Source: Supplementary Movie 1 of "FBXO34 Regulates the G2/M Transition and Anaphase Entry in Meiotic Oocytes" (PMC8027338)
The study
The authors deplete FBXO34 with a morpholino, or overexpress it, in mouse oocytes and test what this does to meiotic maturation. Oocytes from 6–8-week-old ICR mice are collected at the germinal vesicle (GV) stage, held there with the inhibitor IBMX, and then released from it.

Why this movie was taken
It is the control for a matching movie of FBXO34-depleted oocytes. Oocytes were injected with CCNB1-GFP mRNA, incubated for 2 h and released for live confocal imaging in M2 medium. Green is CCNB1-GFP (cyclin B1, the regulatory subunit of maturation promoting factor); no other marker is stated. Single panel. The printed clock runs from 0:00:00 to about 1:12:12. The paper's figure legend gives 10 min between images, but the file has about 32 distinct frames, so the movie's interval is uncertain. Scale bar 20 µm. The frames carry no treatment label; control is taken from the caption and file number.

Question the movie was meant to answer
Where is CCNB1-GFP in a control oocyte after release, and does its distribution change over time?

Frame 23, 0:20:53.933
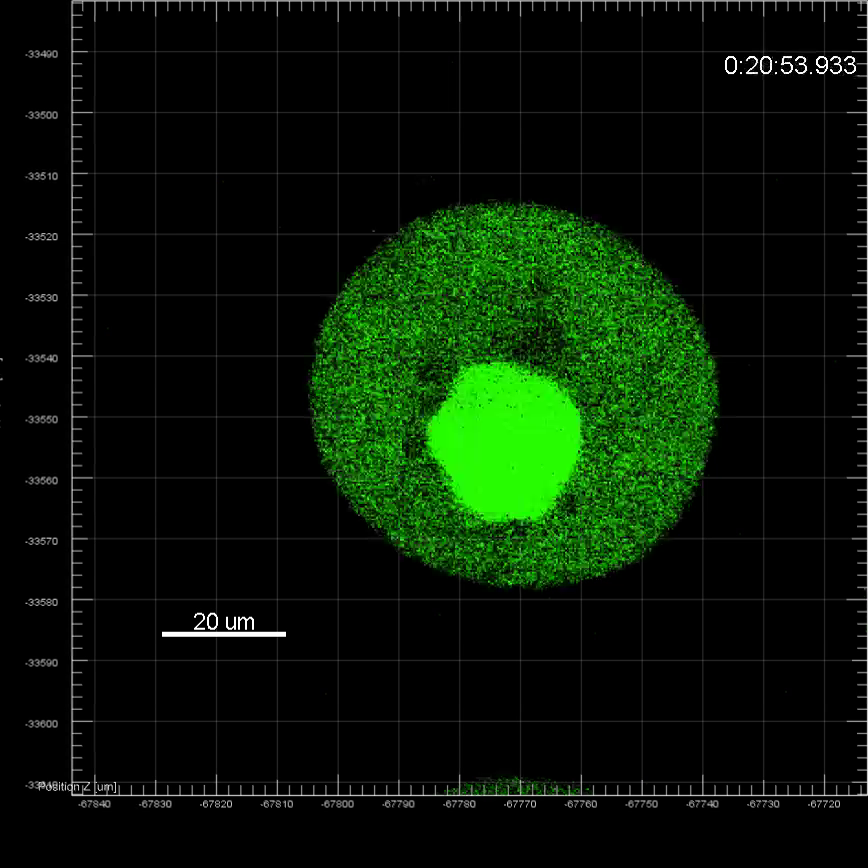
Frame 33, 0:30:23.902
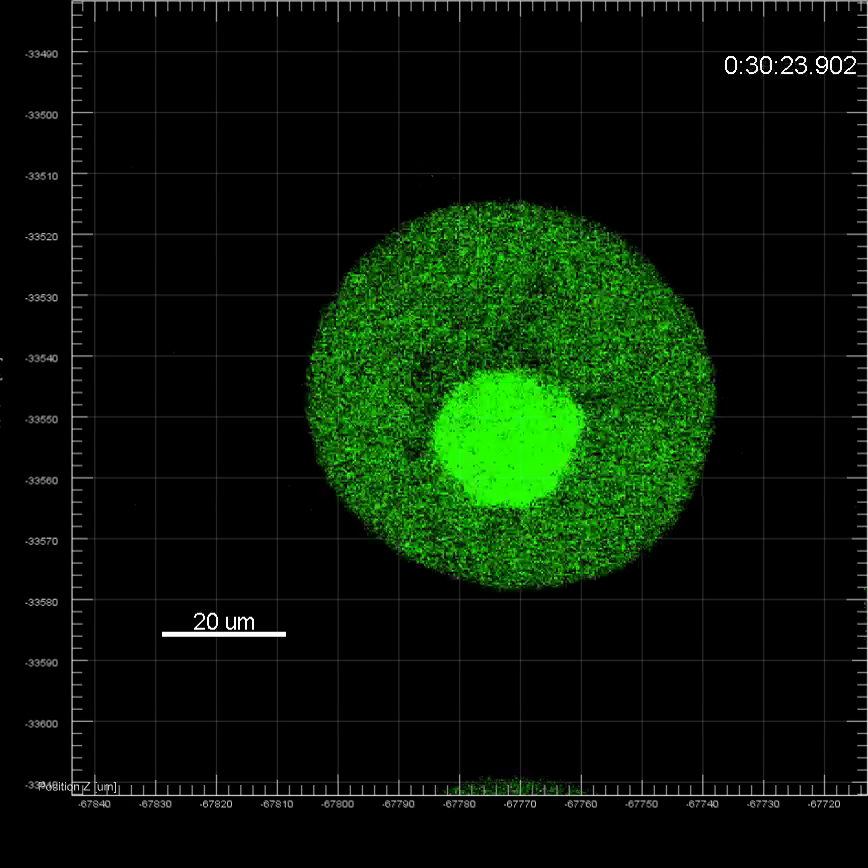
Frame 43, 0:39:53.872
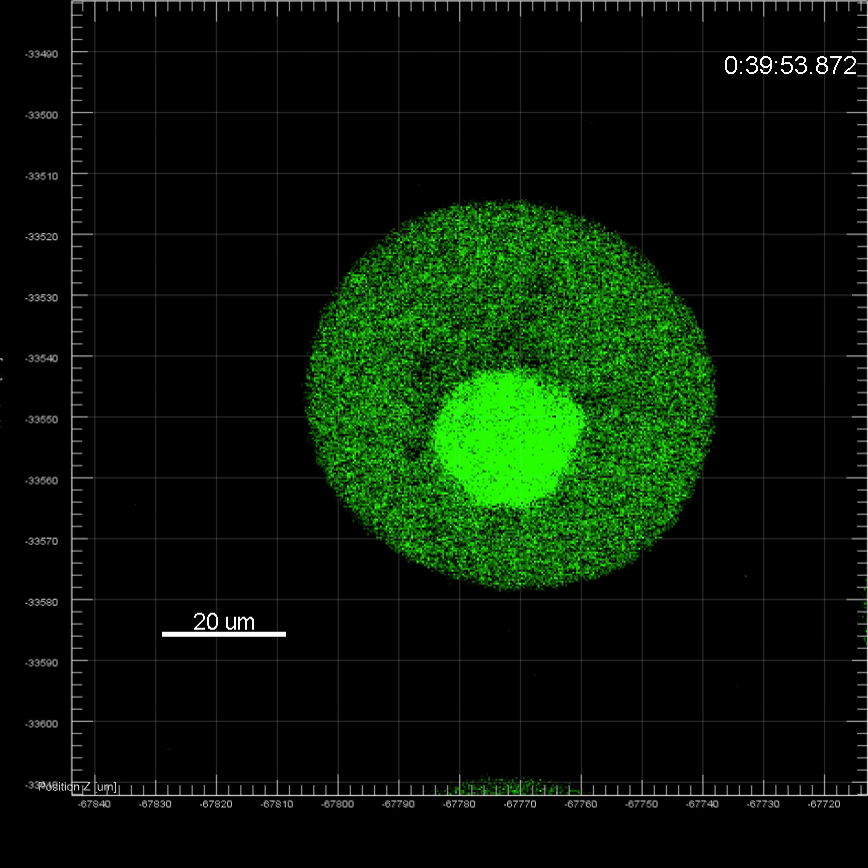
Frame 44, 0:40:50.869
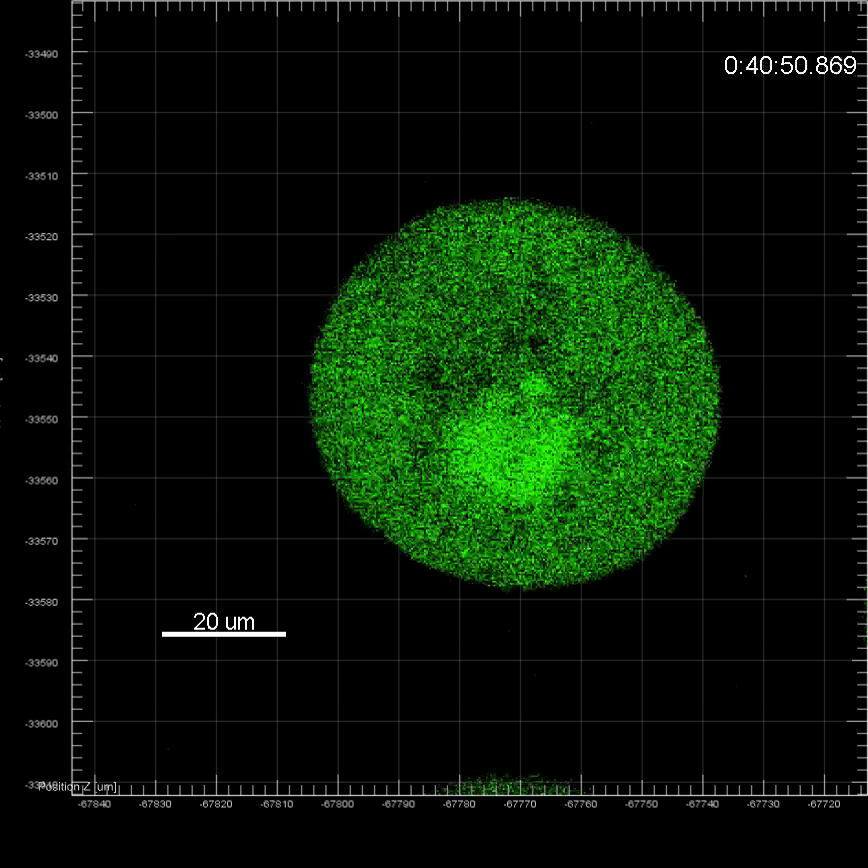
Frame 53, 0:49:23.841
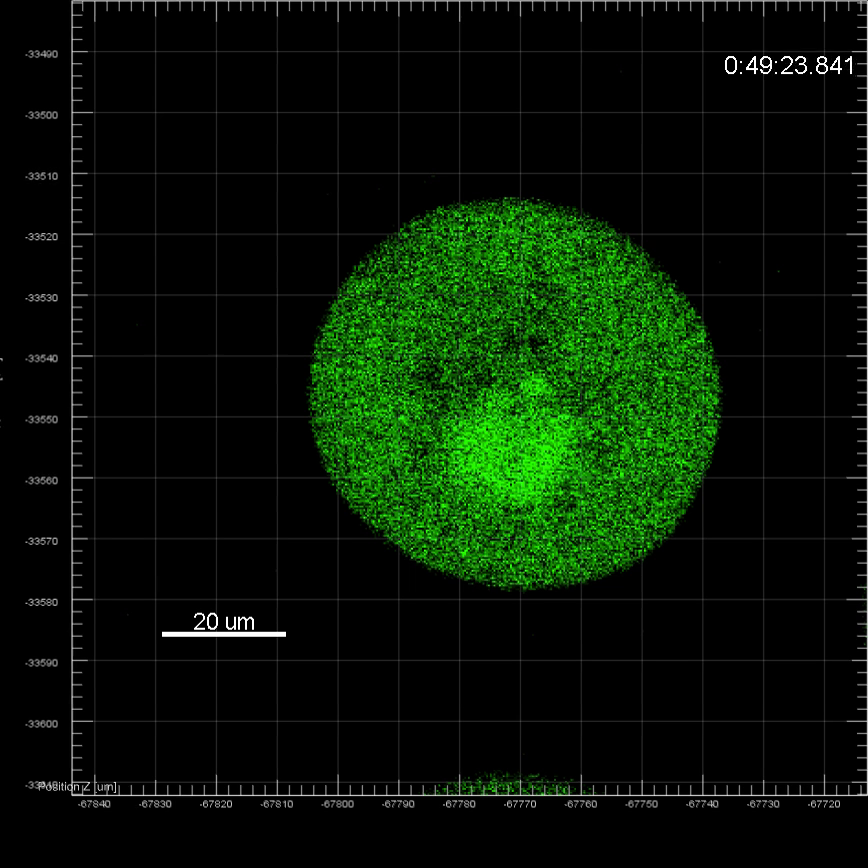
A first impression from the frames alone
Cytoplasmic CCNB1-GFP does not recover after the nuclear pool is released. Frames: the cytoplasm dims by about a fifth when the GV fills (frame 23), gains only about 3% when the boundary fails (frame 44) and ends about 18% below its start (earlier notes). Inference: if the dimming was transfer into a GV holding roughly 6% of the cell volume, mixing should return most of it, and the leftover excess of about 1.3-1.7 times over that small volume is too little to hold the rest. Translation of injected mRNA should if anything add signal. Either some reporter is lost around GV breakdown (early or locally restricted proteolysis, or quenching), or the starting dimming was not pure transfer (focus, bleaching, detector or display change). An early cyclin B1 loss at entry into meiosis I would matter for a study of an F-box protein, but this movie cannot show it.

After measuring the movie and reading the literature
Cyclin signal stays low after nuclear breakdown
In both mouse eggs filmed, the cytoplasm dimmed by 13-20% when fluorescent cyclin B1 filled the nucleus and barely brightened in the following 20-40 minutes after the nucleus opened, but dilution and unknown display settings could account for much of this, so loss of the protein is not shown.

No test of protein loss can be run on these files: they are single-plane, display-scaled and clipped. What they do show is narrower.

Before a mouse oocyte enters meiosis I, cyclin B1 moves from cytoplasm into the germinal vesicle (GV), which then breaks down and should return its contents. In 2 of 2 oocytes the cytoplasm dims when the GV fills and hardly recovers. The control goes 129, 103, then 108 after breakdown and 105 at the end, 19% down. The FBXO34-depleted oocyte goes 148, 128, 131, 129.5, 12% down. The steps are about 10 min apart and the drop is even across the control cell. The one usable neighbour, with a dark GV throughout, stays at 97-99, so bleaching or a display change is not the cause there. The Movie 1 neighbour is a sliver that fell 6% at the key step, against 20% in the filmed cell.

The first reader's argument needs two corrections. Returned protein must also occupy the GV's space, about 4% of the cell, and the cell section grows by 3-3.6%, which, if true swelling, dilutes by 4-5%. Together these cover roughly a fifth to a half of the deficit in the control, and a quarter to three fifths in the other cell, with a linear display.

The remainder depends on assumptions. Noise does not behave like linear shot noise, so gamma or processing is likely, and the black level is unknown. Across settings the missing share is 5-32% in the control and 2-21% in the depleted oocyte. Its timing moves too: mostly at filling if the display is linear, on release in the control if it is square-root-like. The naive whole-cell sum ends only 1.3% below its pre-filling value, which also argues against reading the annulus alone as loss.

If loss is real, a mechanism exists: the GV is described as the site of maximal APC/C-Cdh1 activity (PMC3659288). Against it, cyclin B1 in GV oocytes takes about 4 h to halve (PMC5658433), and endogenous cyclin rises over 20% by 2 h (PMC4418673). The nearest assay, PMC5394759, tracks the same reporter; I did not see its traces. The source paper reports localisation only; Fig 3C shows the dimming by eye without comment.

Verdict: the dimming without recovery is real in both oocytes; dilution and display explain an unknown but substantial part; proteolysis is untested. Nothing follows about FBXO34.

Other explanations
1. Field-wide bleaching, lamp or display change: excluded in Movie 2 by the constant neighbour; made unlikely in Movie 1 by the sliver's small change, though it did fall 6% at that step. <5% as main cause.
2. Dilution alone: real, falls short by 10-16 points (Movie 1) and 5-10 points (Movie 2) of 100 under linear display. 15%.
3. Display transfer and black level: Movie 1 noise sd is flat at about 47 from mean 60 to 160; Movie 2 falls from 51-53 to 40 as brightness rises; neither looks like linear shot noise. A black level of 60 with swelling leaves 0.945 and 0.976. 35% that it removes most of the shortfall.
4. Underestimated GV signal: conservation at filling would need display levels of about 440-460 (Movie 1) and 380-440 (Movie 2), against my 316 and 264; the estimator read 160 for a true 180 in one control tail, so it can be low, but not enough to close that gap unless the display compresses. 15%. It would not explain the final state, when the GV is unsaturated.
5. Plane or focus: single plane; cell shifts late in Movie 1, but the drop is one step and repeats. 10%.
6. pH, quenching or optical change of the oocyte at GVBD: the neighbour does not control for this. 10%.
7. Proteolysis: 20%. Causes can add, so figures overlap.

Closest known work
Nearest opened: PMC5394759, the same assay: cyclin B1-GFP every 10 min in mouse oocytes, total and nuclear intensity plotted. The passages read report accumulation and nuclear entry, no post-GVBD deficit; its figure was not viewed, so its trace may show one. What is left as new is only the cytoplasm/neighbour measurement across GVBD in two cells.
PMC3659288 (opened): 'the GV is the focus of maximal APC-Cdh1 activity in mouse oocytes (Holt et al., 2010)'. Same candidate mechanism; no such accounting in the passages read. Holt 2010 itself was not found or opened.
PMC5457479 (opened): APC/C-Cdh1 destroys cyclins at GV stage and moderates Cdk1 rise after GVBD; blots and kinase assays.
PMC5658433 (opened): cyclin B1 falls about 50% in 4 h of cycloheximide in GV oocytes (about 3% per 10 min), slower than a linear reading here would need; argues against simple bulk turnover.
PMC4418673 (opened): endogenous cyclin B1 rises over 20% by 2 h after release; opposite sign, blots.
PMC6416240 (opened): reporter destruction in late prometaphase; later stage.

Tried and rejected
Codec keyframes as cause: within an acquisition cytoplasm changes by <1 unit. Uneven focus: drop uniform. Raw whole-cell display sum rises on filling despite clipping (12.9, 13.4, 14.9, 14.8, 13.9, 13.5, 13.4, 13.2 million): unusable as protein content; taken at face value, its end is only 1.3% below frame 22, because the GV area now adds signal. That runs against a large loss.
Other results against my reading: Movie 1 sliver fell 6% at the filling step; the sd of 48 used for Movie 2's GV estimate is too high (measured 40 in bright cytoplasm), so that GV value is likely an overestimate; one estimator control was 11% low; the former-GV radius and Movie 2's late value (140) in a check were assumed, later measured 160 at frame 53 and 144 at frame 56. Small fixed patches on Movie 2's neighbour include edge or background and drift (e.g. 30.7 to 21.2); only the annulus was used.

